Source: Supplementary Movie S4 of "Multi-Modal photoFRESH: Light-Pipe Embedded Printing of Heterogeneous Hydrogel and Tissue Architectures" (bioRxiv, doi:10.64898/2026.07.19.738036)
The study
The authors print hydrogel scaffolds by moving a light-emitting optical fibre through a bath of photocrosslinkable gelatin (GelMA) microspheres. Print speed sets how much light each region receives. Scaffolds are placed in PDMS molds with two posts and seeded with mouse C2C12 myoblasts in a collagen gel, which are then differentiated into skeletal muscle.

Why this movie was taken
It is a functional test of one muscle construct, with a bipennate scaffold (parallel filaments at ±45°) printed at 35 mm/min; a companion movie shows one printed at 25 mm/min. It is live calcium imaging, shown in greyscale; the indicator is not named in the text available. Single view. A label at top left gives the condition: "Spontaneous" (no pacing), then electrical field stimulation at 1, 5, 10 and 20 Hz. Scale bar 500 µm. No clock is printed, and frame interval, playback speed and culture day are not stated. In the last frame the scale bar is dimmed too, so overall darkening there may be a video fade.

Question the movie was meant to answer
What does the calcium signal in this construct do without pacing and at each stimulation frequency?

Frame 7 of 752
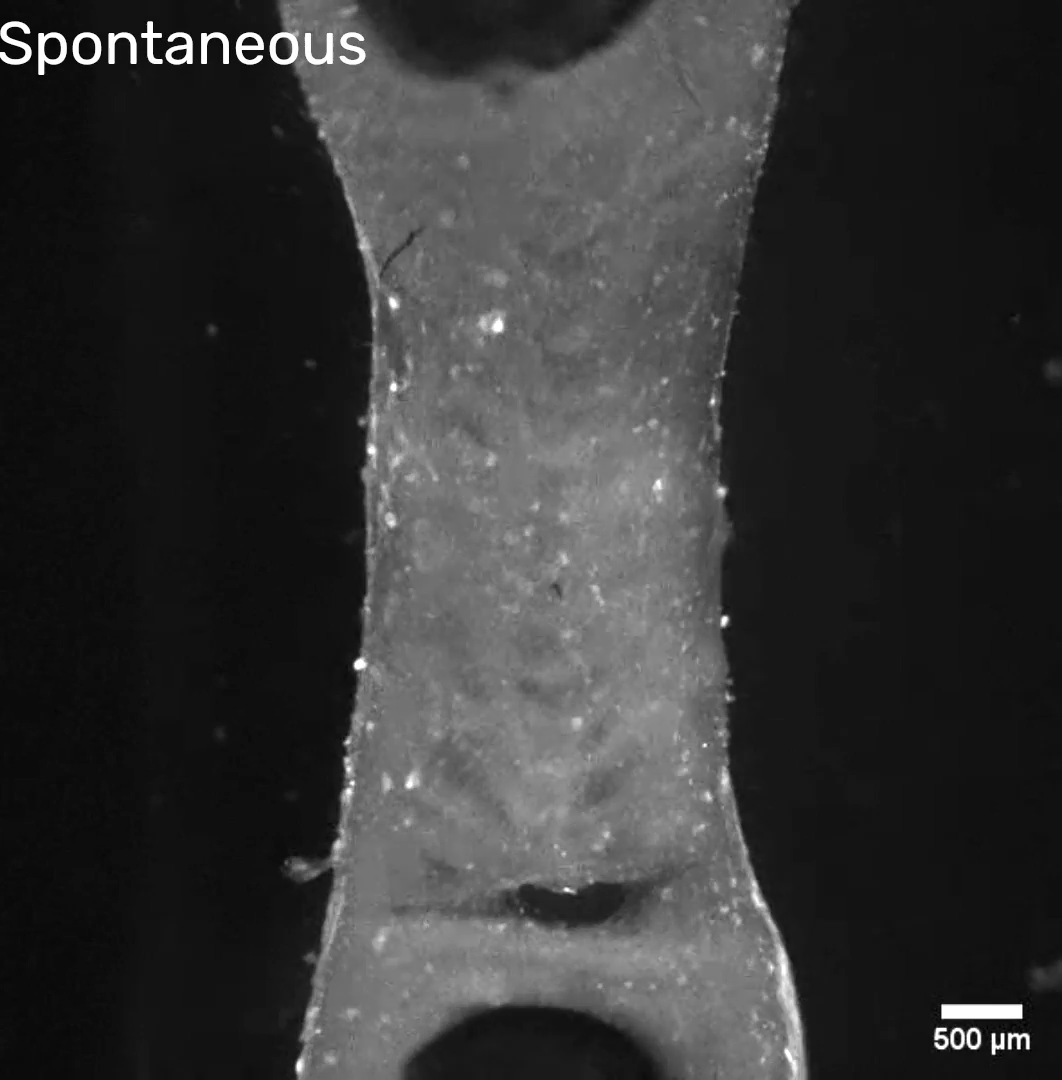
This construct is a band of engineered skeletal muscle: C2C12 myoblasts in collagen, differentiated around a printed GelMA scaffold and anchored by two posts. The tissue spans the posts and narrows to a waist about 2 mm wide, as expected when cells compact their gel against fixed anchors. Faint V-shaped dark bands near the lower post fit the ±45° bipennate filaments, which probably guide myotube direction, though single myotubes cannot be resolved here. A gap in the tissue near that post may locally interrupt force transmission.

In skeletal muscle generally, membrane depolarisation moves Cav1.1, which opens RyR1 and releases calcium from the sarcoplasmic reticulum. Calcium binds troponin to permit contraction, and SERCA then pumps it back. Mature myotubes are largely uncoupled electrically, so field pulses should synchronise them. Raising the rate from 1 to 20 Hz tests whether calcium clears between pulses or its transients fuse, as in tetanus.

With no pacing, the tissue shows a diffuse, moderate indicator signal with no obvious region of raised calcium. The scattered bright spots, many along the edges, are probably rounded or dying cells holding high calcium or excess dye. One frame cannot tell rest from spontaneous firing, so this serves as the provisional baseline.

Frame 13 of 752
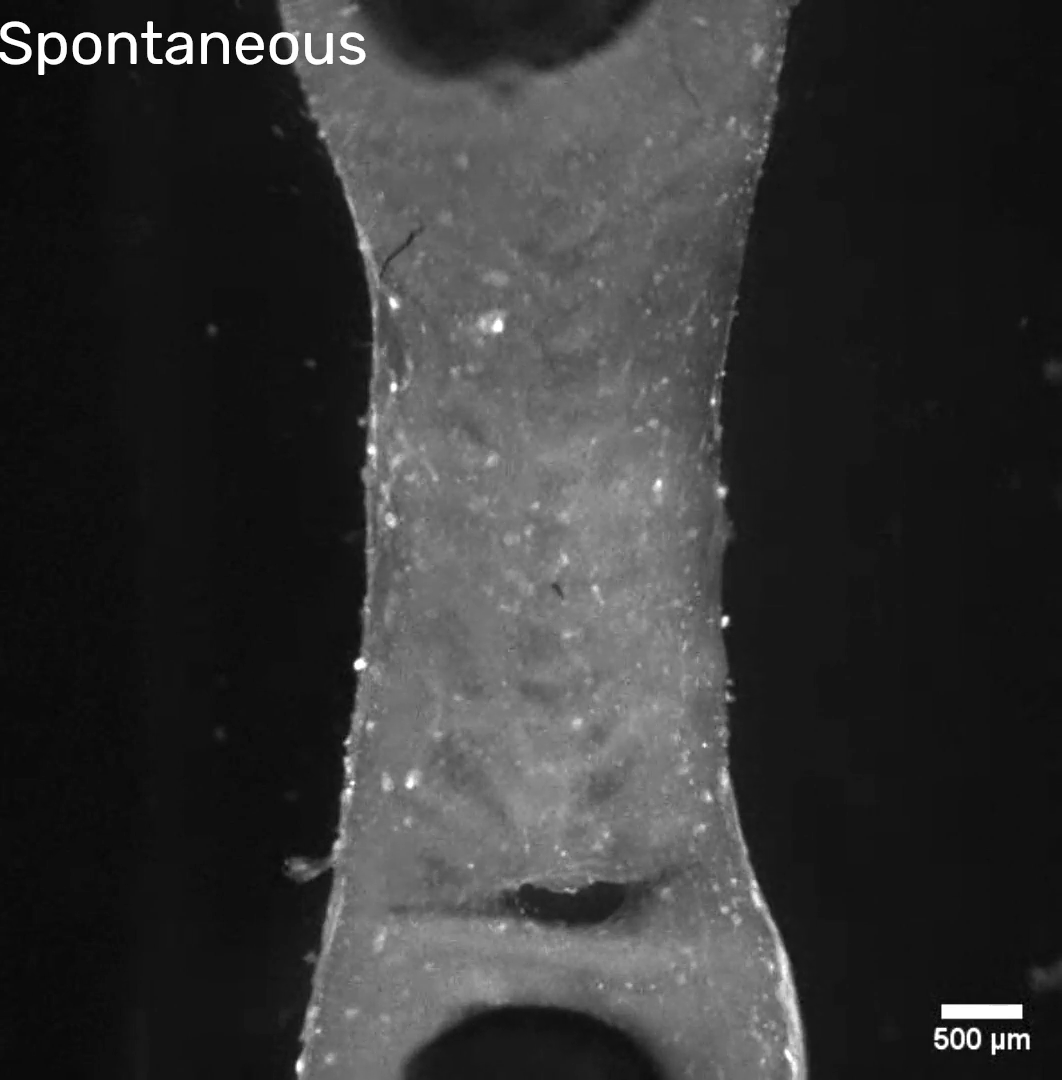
The muscle is already active without pacing. Over this short stretch myotubes along both free edges brighten, dim and brighten again, and the interior follows weakly, as expected if many cells release calcium from the sarcoplasmic reticulum together and pump it back. The brighter states at the start and end are about six frames apart. The gap's rim and the upper waist stay almost level, so a flickering lamp cannot explain it.

The tissue also twitches very slightly. In both bright states, landmarks near the two ends of the muscle move toward each other by less than 10 µm, then return, while the posts stay put. Calcium is therefore probably reaching troponin and producing some force.

The earlier frame now looks like a point near the top of a small beat rather than rest. The brightest compact spots barely change, which supports reading them as rounded or dye-loaded cells. Two beats cannot show whether the rhythm is regular or what triggers it.

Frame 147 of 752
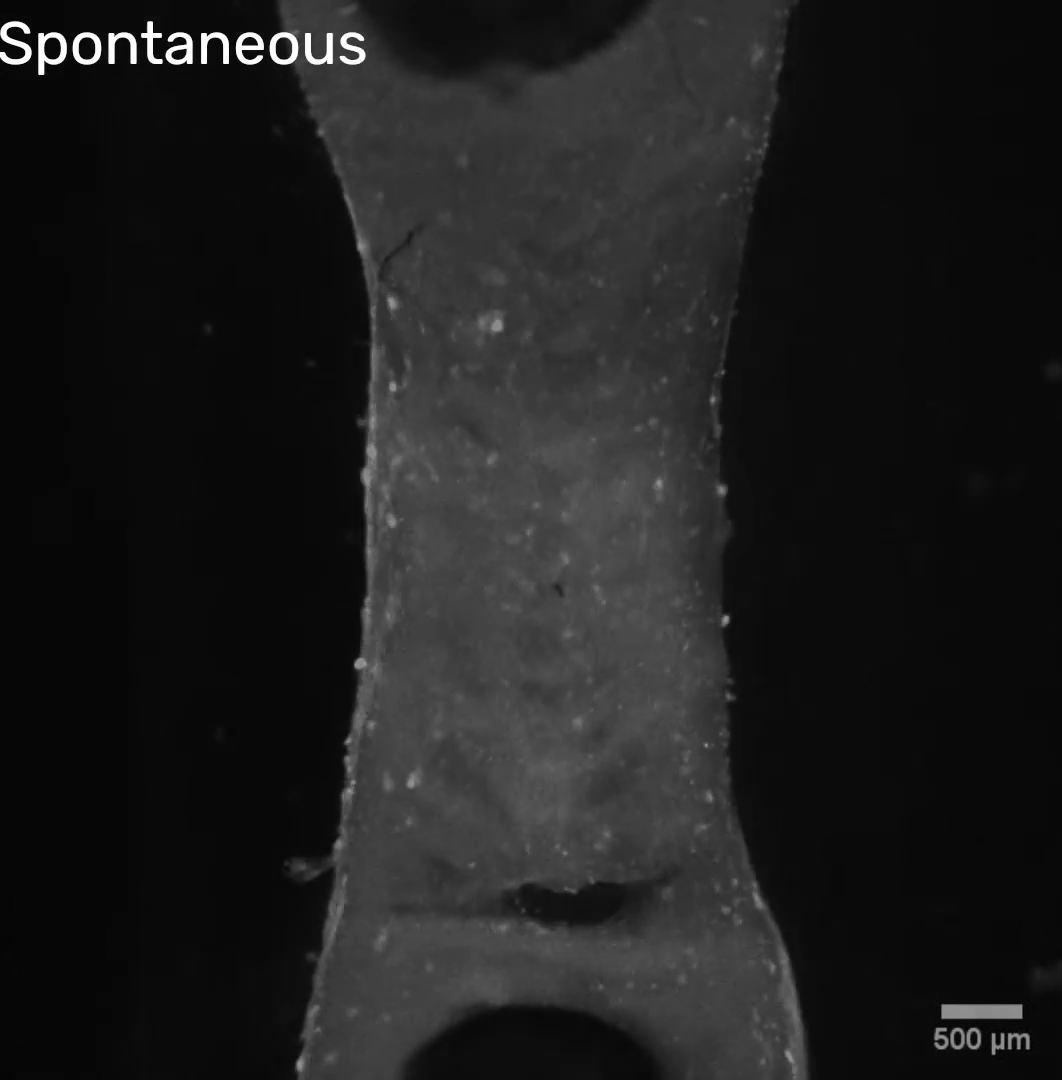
The muscle fires rhythmically throughout the unpaced segment. Myotubes along both free edges release and clear calcium together about every six frames. The edges rise roughly 10 to 40% above their low points, most strongly in the middle of the segment and weakly soon after, while the interior brightens diffusely by up to about 13%, probably from deeper myotubes. The frames compared are two apart, so a faster rhythm could look the same.

Each beat moves the tissue: landmarks near the two ends approach by up to about 16 µm and spring back, with the posts still. These are therefore contractions, too weak to bend the posts visibly.

Cells on opposite edges firing together must share a trigger or be coupled, perhaps through gap junctions kept by immature myotubes or through stretch. In other work, a few C2C12 myotubes contract spontaneously in culture (PMC3534077), though another study found such activity negligible (PMC10640616). The oblique midline regions show no distinct streaks, so part of the tissue stays silent. The final darkening, in which the scale bar dims too, is the video fade.

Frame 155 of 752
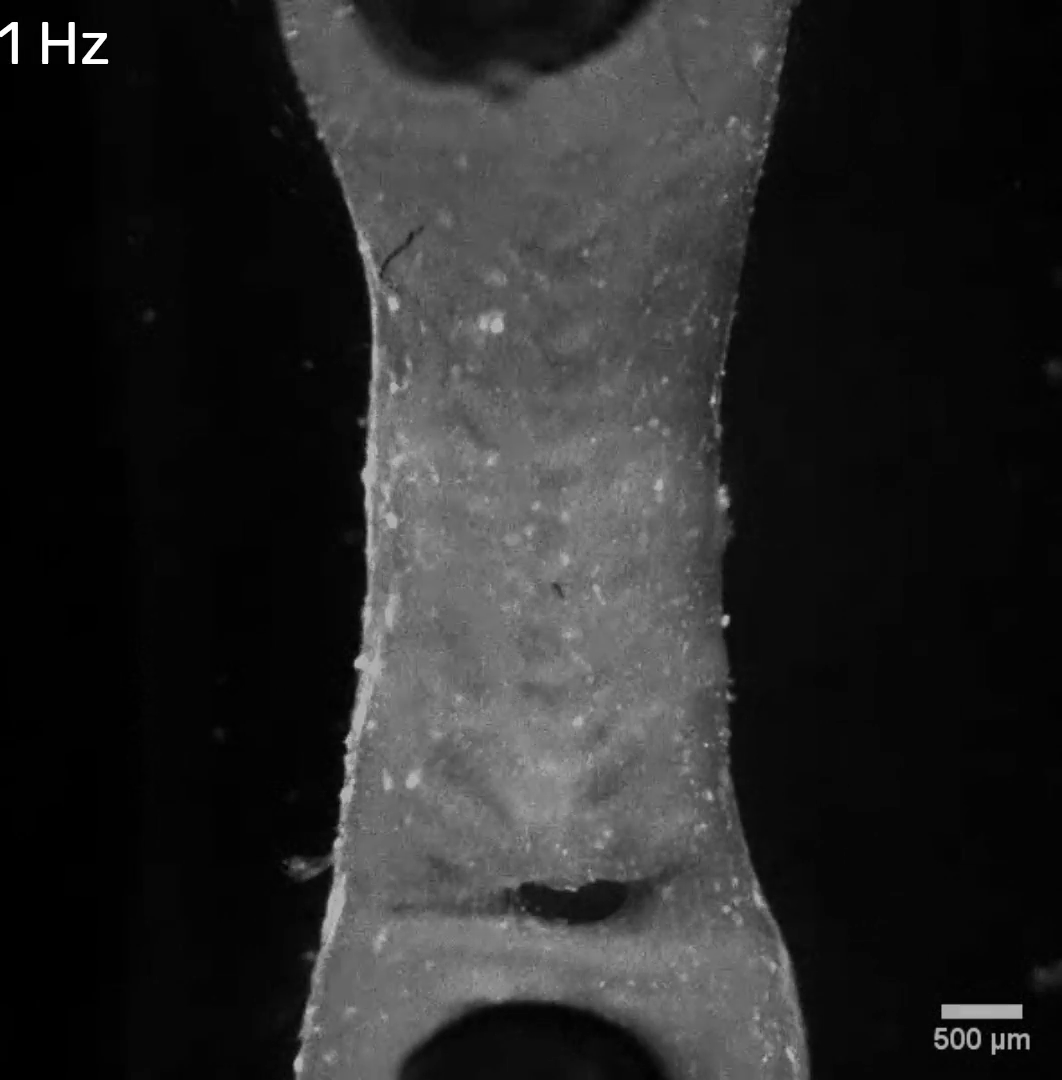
The muscle is still beating on its own as the 1 Hz label appears, and no paced response has occurred yet. Allowing for the video fade, one free edge is well above its resting level, with elongated streaks that are probably myotubes aligned along the tensioned edge. The midline and gap rim are not selectively lit. That is the pattern of the unpaced beats, so one of these beats is the simplest explanation.

The general brightening is probably not calcium. Once the fade is allowed for, tissue near the lower post, the waist and the rounded cells all step up by roughly a third while the empty background becomes darker, as expected if this clip is displayed with a different contrast.

The posts sit about 45 µm closer together than in the unpaced segment. The tissue may be pulling harder or compacting, or the sample may have settled between clips; the change happened while nothing was shown. Whether pulses excite the silent midline remains to be seen.

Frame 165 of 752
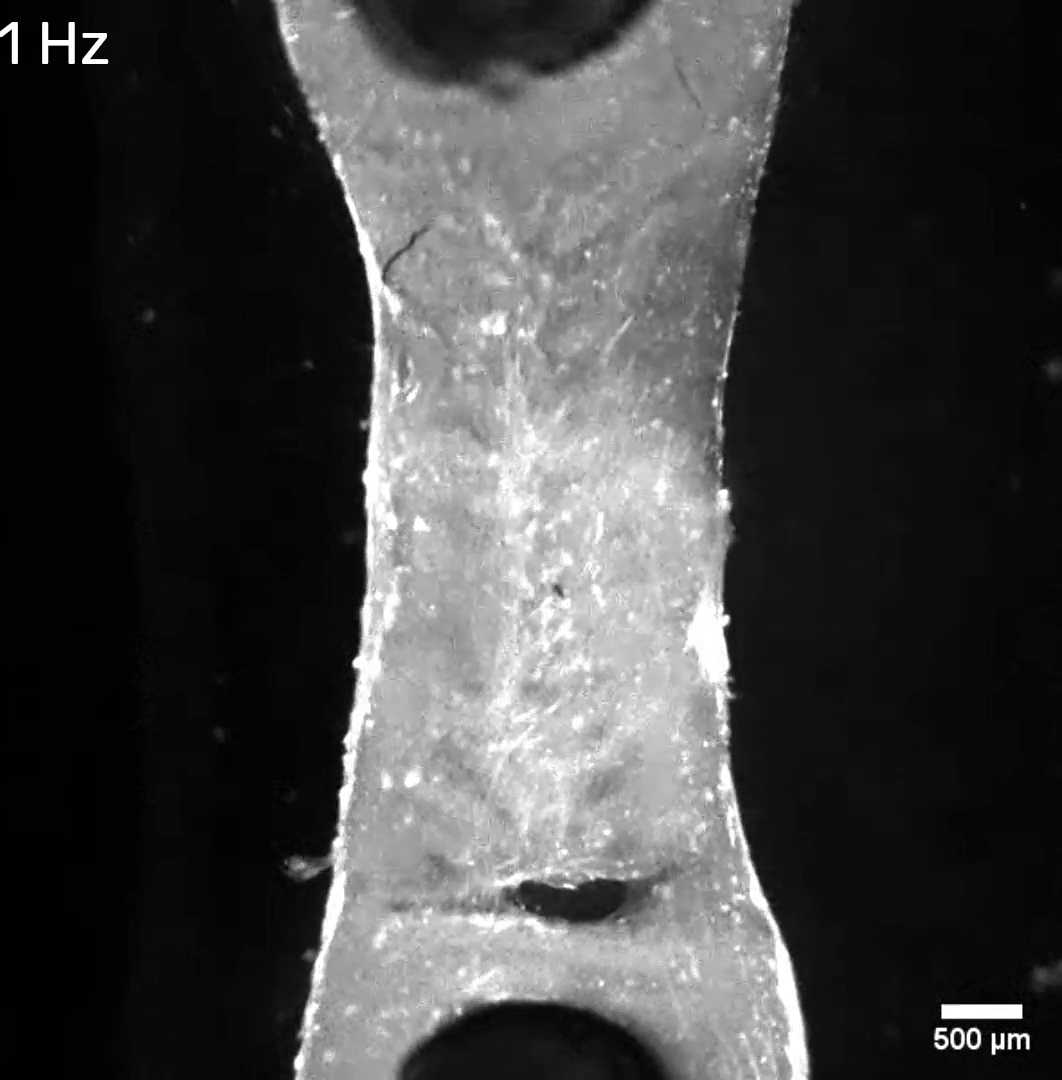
The first clear paced response arrives in the latest frame, and it recruits far more muscle than the spontaneous beats. Oblique, V-like streaks along the midline, a dense patch on one free edge and the gap's rim all light up together with both edges, within about two frames, as expected for fast RyR1 release after a field pulse. The slant of the streaks fits the ±45° scaffold guiding the myotubes. Midline myotubes that stayed silent unpaced are thus excitable and lacked a trigger.

Four frames earlier the edges had brightened and returned to baseline without the midline. That is too soon for a 1 Hz pulse pair and matches the unpaced pattern, so it is probably a spontaneous beat rather than an earlier paced transient. The scale bar is fully bright throughout.

The muscle twitches with the paced release: landmarks near its two ends approach by about 25 µm while the posts stay still. Most shortening is therefore taken up inside the tissue. The upper waist beside the patch responds weakly.

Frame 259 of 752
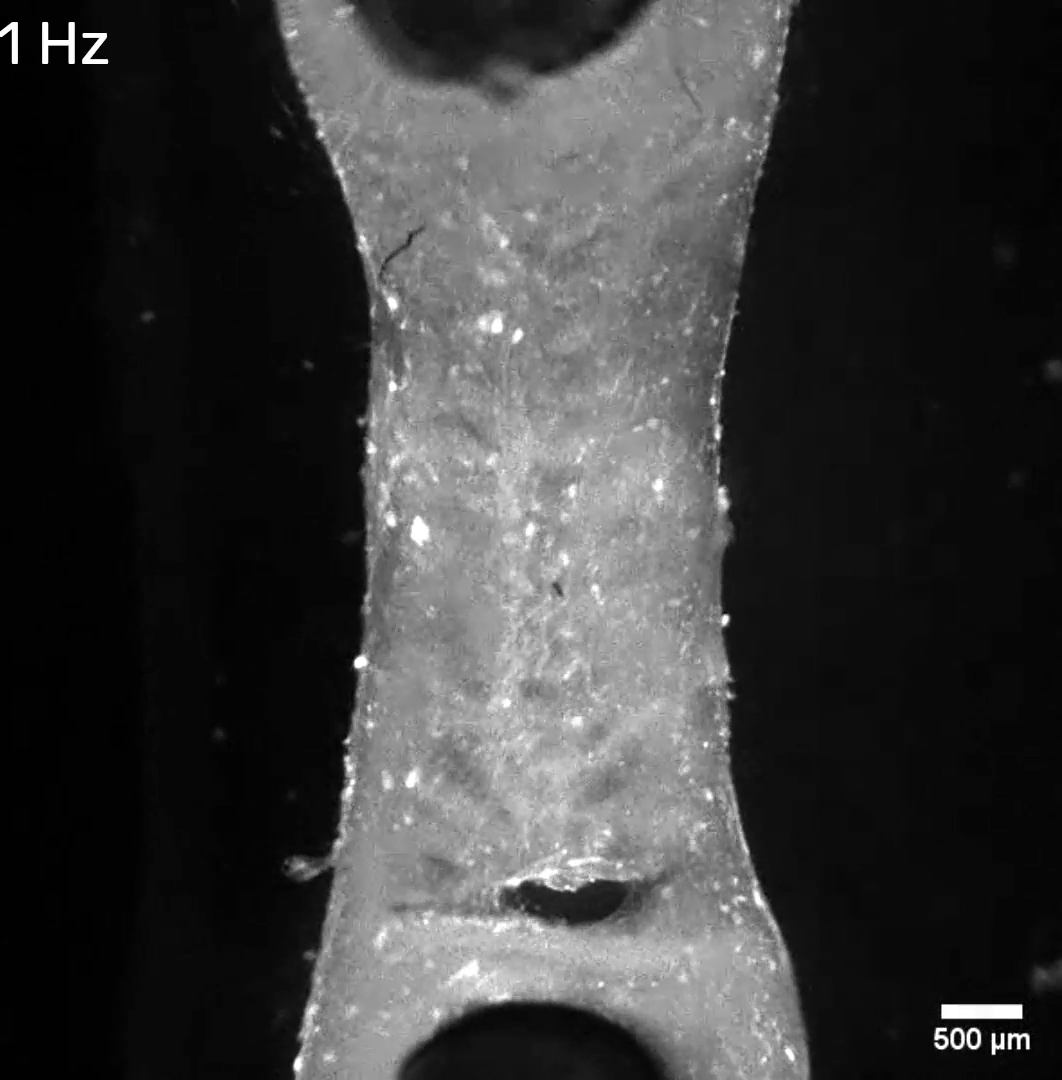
The muscle answers each 1 Hz pulse with a shared calcium transient of nearly constant size. Responses peak about every 28 frames since the first, and each lights the midline streaks, both free edges, the gap's rim and the dense patch. The latest frame comes about ten frames after a full-strength peak, so its dim patch shows clearance rather than depletion or failed excitation. Signal rises within about two to four frames and mostly falls over the next four to six, fitting fast RyR1 release and slower SERCA uptake.

Spontaneous activity persists but thins out. At first the edges still beat about every four frames between pulses; later such beats are sparse, though parts of the edges and a few midline streaks fire again shortly after the last pulse. Pacing may be overriding the spontaneous trigger or leaving cells briefly refractory. A cluster inside one edge brightens on its own schedule, so some compact bright bodies are active cells.

Each paced transient brings a twitch: landmarks near the two ends approach by roughly 20 to 30 µm, then relax.

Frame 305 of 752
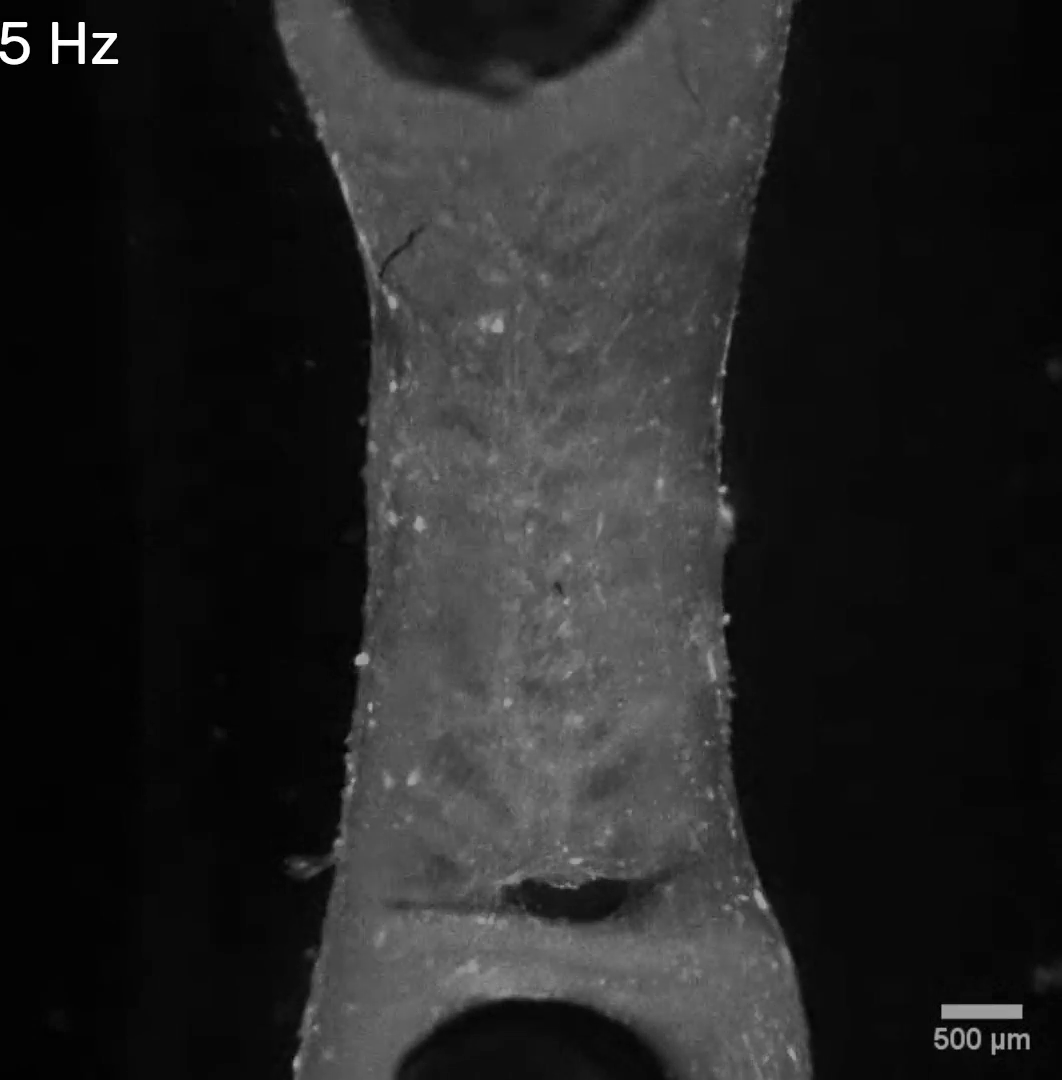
The muscle is coming down from a shared calcium transient as the 5 Hz block opens. Once the fade-in is allowed for, both free edges, the midline and the dense edge patch all fall between the first visible frames, so the release was not confined to the patch. The patch stands out because it is so bright, and it breaks into narrow streaks even as the fade brightens everything else. SERCA is probably clearing the calcium.

The tissue is relaxing at the same time. Landmarks near its two ends, closer together in the first frame, move apart by more than 10 µm in the next, as expected when a twitch ends. The posts now sit about 40 µm closer together than in the 1 Hz clip, a step made between clips that could be rising tone, compaction or settling.

The large bright body inside one edge dropped before the switch while the steady rounded pair did not, supporting an active cell. With pulses 200 ms apart transients could begin to overlap, but no sustained elevation is visible yet.

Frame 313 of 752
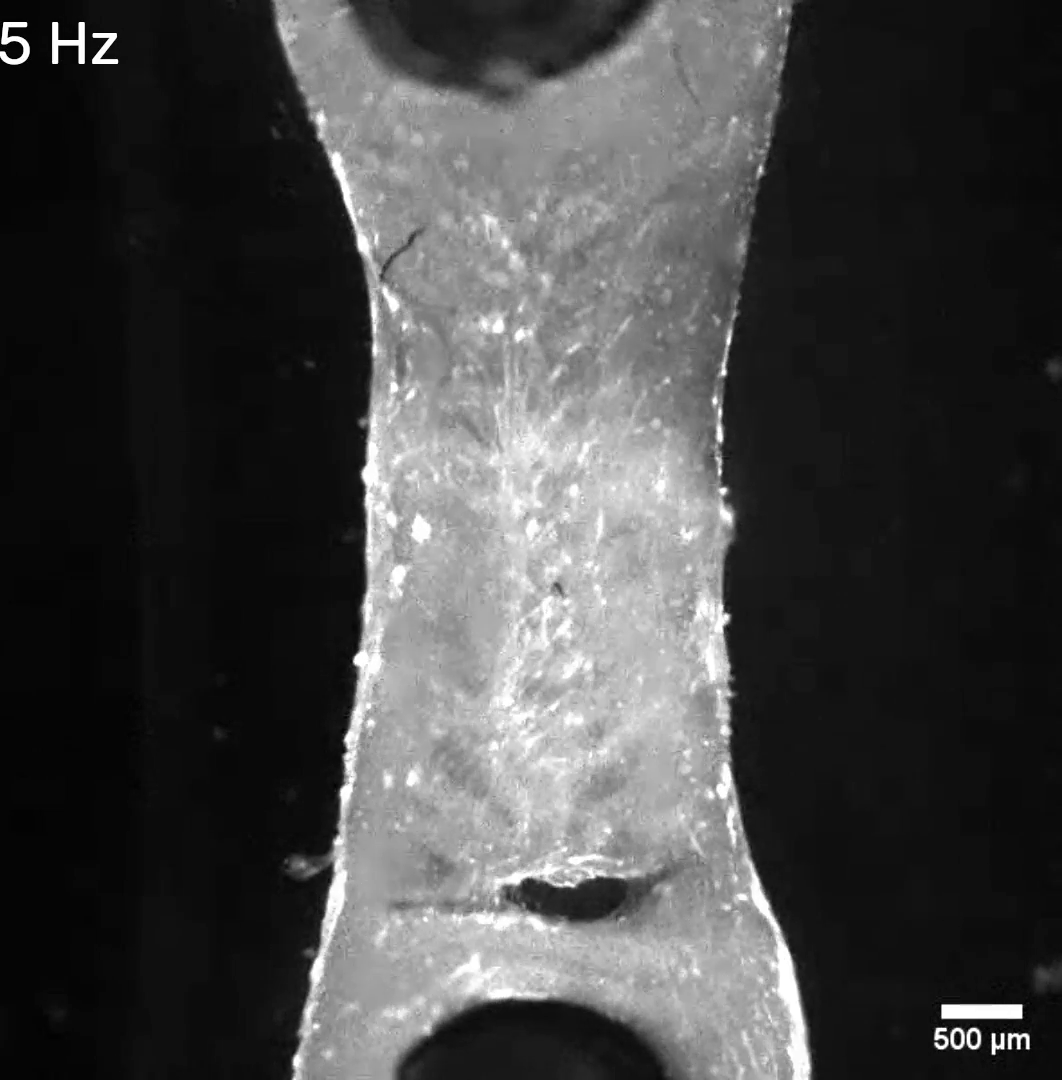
At 5 Hz, myotubes across much of the construct release calcium together, clear most of it, then release again. Both free edges, the oblique midline streaks and the gap's rim brighten, dim over the next few frames, then rise within about two frames, with peaks about six frames apart, which fits one response per pulse. The scale bar is at full brightness throughout this cycle, so this is not the fade. SERCA is probably keeping up well enough to prevent fusion, although residual calcium may remain in some cells.

The dense edge patch follows the group with a small delay: it is still solid when the edges have begun to dim and only partly filled when they peak again. Slightly later excitation, or a slower rise in that thick bundle, could explain this. A small body inside the opposite edge pulses with the group, so it is probably excitable; the lower rounded pair changes no more than the haze around it.

The tissue twitches with each transient. Landmarks near its two ends approach by roughly 15 to 25 µm and largely return, while the posts stay still.

